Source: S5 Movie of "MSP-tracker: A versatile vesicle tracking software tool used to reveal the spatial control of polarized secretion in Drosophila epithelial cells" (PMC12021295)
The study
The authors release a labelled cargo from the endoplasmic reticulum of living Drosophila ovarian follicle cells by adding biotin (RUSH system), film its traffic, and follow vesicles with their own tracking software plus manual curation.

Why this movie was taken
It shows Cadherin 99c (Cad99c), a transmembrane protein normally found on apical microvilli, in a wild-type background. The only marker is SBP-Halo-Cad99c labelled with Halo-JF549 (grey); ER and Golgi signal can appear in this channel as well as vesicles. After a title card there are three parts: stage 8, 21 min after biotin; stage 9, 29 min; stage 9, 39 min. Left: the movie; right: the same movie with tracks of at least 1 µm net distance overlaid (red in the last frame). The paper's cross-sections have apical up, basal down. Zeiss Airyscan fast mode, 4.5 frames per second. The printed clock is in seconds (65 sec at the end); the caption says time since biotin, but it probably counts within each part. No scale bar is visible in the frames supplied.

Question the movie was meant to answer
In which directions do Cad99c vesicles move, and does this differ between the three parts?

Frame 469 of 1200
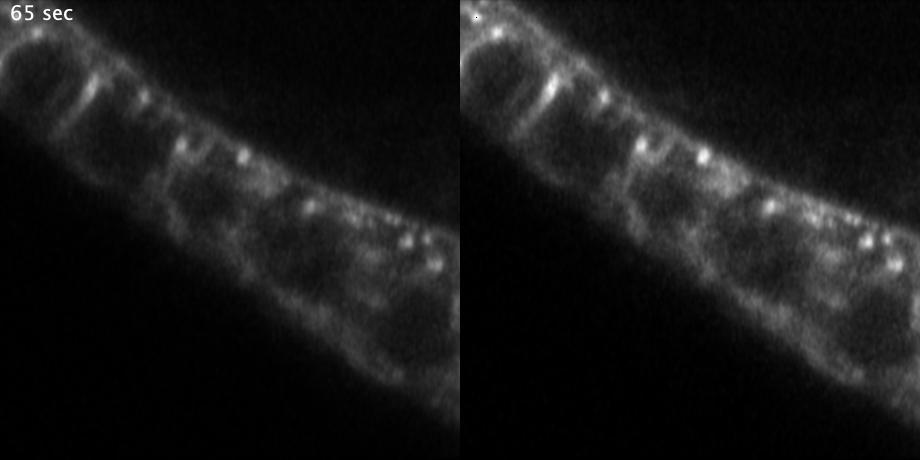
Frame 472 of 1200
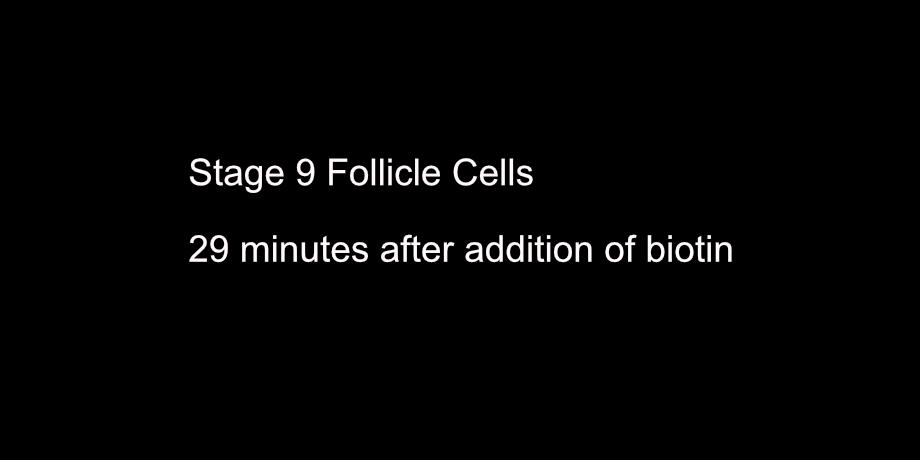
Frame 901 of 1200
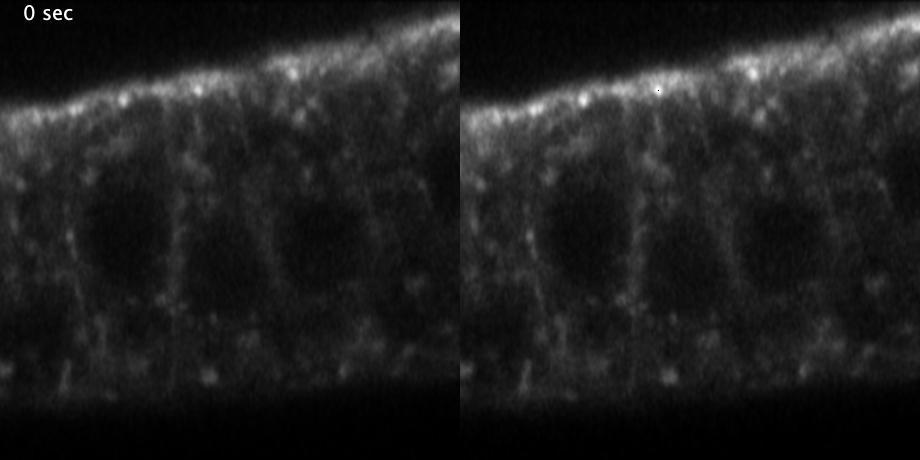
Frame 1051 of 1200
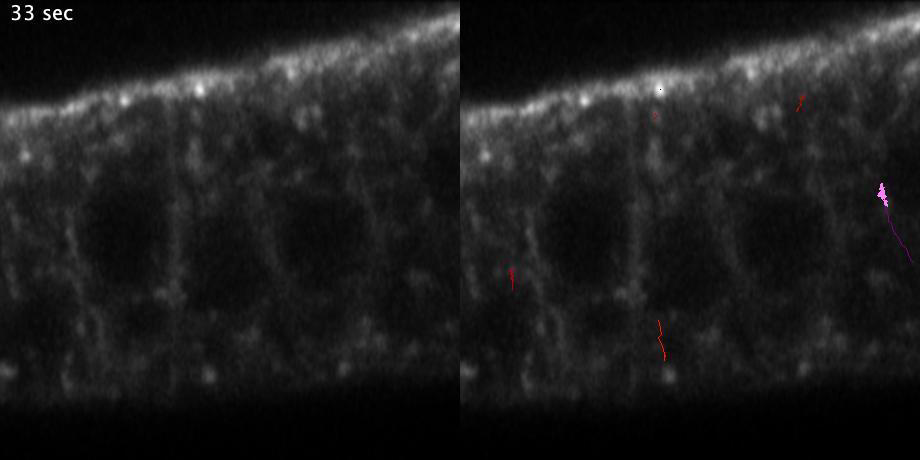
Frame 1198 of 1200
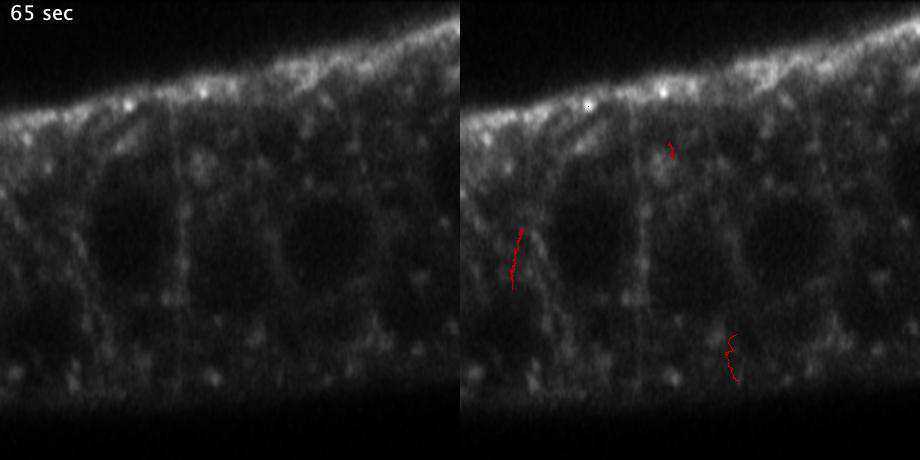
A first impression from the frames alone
Two basal crawls beneath one resident apical spot may be a single carrier that pauses. Seen: a track starts just under the persistent bright apical spot at about 33 s and lengthens basally until about 44 s. A second basal track appears around 55 s close to where the first ended, relative to the same apical spot. A brief apical run occurs in the same column at 57 s. Inference: this may be one carrier that moves, pauses for about 11 s and resumes, so the basal tally of six may count one object twice. Alternatively, the column may be a repeatedly used two-way route between the apical spot and the bright body beneath it, for example endocytic retrieval or recycling.

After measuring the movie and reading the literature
Two counted basal runs are probably one carrier
In one 65-second film, two of the six tracks drawn as moving away from the cell surface are probably a single slow blob, already lying below the surface when filming began, that rose a little, turned round, stalled for about 11 seconds beside a bright body and crept on; what kind of compartment it is was not tested.

The decisive test, identity through contact with a bright body, cannot be completed in a single-colour, single-plane film, so the main claim is a probability. It covers two of six basal tracks in one film.

In the 39-minute part, Cad99c already coats the apical surface and apical bias is lost. The authors presume endocytosis balances secretion. Two basal tracks lie below a bright apical spot. The second starts 0.24 um from the end of the first, 10.5 s later, and Fig 5C plots them as separate arrows.

In the unmarked panel, a spot descends to the shoulder of a bright body, where a dimmer feature remains in every decoded gap frame and then moves basally. Its flux is level across the join, at about 1,200-1,400 in the gap and 1,015-1,475 afterwards, and the body does not brighten on arrival as fusion would predict. Against this, about a third of the flux is lost before the gap, filtered contrast roughly halves, neighbouring light may contaminate the measurement, and the forward-backward following test also passes for 57 of 69 arbitrary peaks. I hold one carrier at about 75%.

Where the carrier came from is clearer. A structure occupies the column from the first frame. It divides at about frames 1019-1031; its upper part rises about 0.8 um, turns at about 1051 and becomes the first counted run. The rise is below the 1 um filter. Fresh budding from the apical spot at 33 s is therefore unlikely, although endocytosis before filming cannot be excluded. The second run is about 0.81 um after drift correction, so drift may have helped it pass the filter.

Other checks narrowed the finding. The column is not a special route: another has as many subapical track starts. Kymographs at three other basal-track starts showed no such turn, two of them poorly resolved. Among five similar pairs in S6 and S8, raw frames clearly support a waiting spot in one, in S8. Slow net speed is not evidence of a different class, because the paper plots maximum segment speeds.

The compartment is untested. The paper finds Cad99c in Golgi and Rab11 endosomes and warns that mini-stacks can be tracked falsely, so either fits. Pauses and reversals are well known, and inconsistent movement along trajectories is described in this tissue.

If the two runs are one carrier, six basal tracks become five in this film. The pooled plots were not re-counted, and spinning-disc films show the same loss of bias. What remains is a small counting caution, not a challenge to the paper.

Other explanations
1) Carrier 1 fuses with the body or leaves focus, and another element emerges at the same place. For: dimming, contact. Against: a feature persists, flux is level across the join, the body does not gain. About 20%.
2) Fresh endocytic retrieval from the apical spot at 33 s. For: the authors' presumption for late basal tracks; track 1 starts below the spot. Against: the object was in the column earlier and approached its turning point from below. About 7%. Endocytosis before the clip is untestable.
3) A preferred two-way route. Not supported: another column has the same number of subapical track starts (3 and 3), although traffic in both directions did occur here.
4) Noise or drift. Rejected for run 1. For run 2 about 0.81 um of real motion remains, but drift may have carried it towards the 1 um cut-off.

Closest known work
PMC12021295 (source, opened): the same two tracks, counted separately.
PMC7618930 (opened; same groups): secretory-vesicle movement in Drosophila egg-chamber epithelium is inconsistent along a trajectory and is segmented; nearest in tissue. It does not treat this film or basal counts in the passages read.
PMC12937800 (opened passages): Rab6 and Rab5 vesicles alternate runs and pauses; mammalian cells.
PMC10662051 (opened passages): vesicles with dynein and kinesin-3 run, pause and reverse in vitro.
PMC4958304 (search abstract only): microtubules and apical Rab11 transport in Drosophila epithelia.
Left as new: only that one plotted basal pair in this film is probably one carrier, and that its first counted run followed an uncounted rise.

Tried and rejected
Forward-backward closure as proof of identity: rejected, 57 of 69 arbitrary peaks close. Signal persistence alone: insufficient, 85th percentile. Speed contrast with the paper's 0.85 um/s, used in my first draft: withdrawn, the plotted speeds are segment maxima. Preferred column: rejected, another column ties. Repetition in S6: not supported on raw frames; one S8 pair is. Turn-around at other basal tracks: not seen at three starts examined, two poorly resolved. Repeated frames: none. Drift: measured; band registration and the second landmark were unreliable, so the apical spot was used. Fresh budding from the apical spot: rejected from earlier frames.

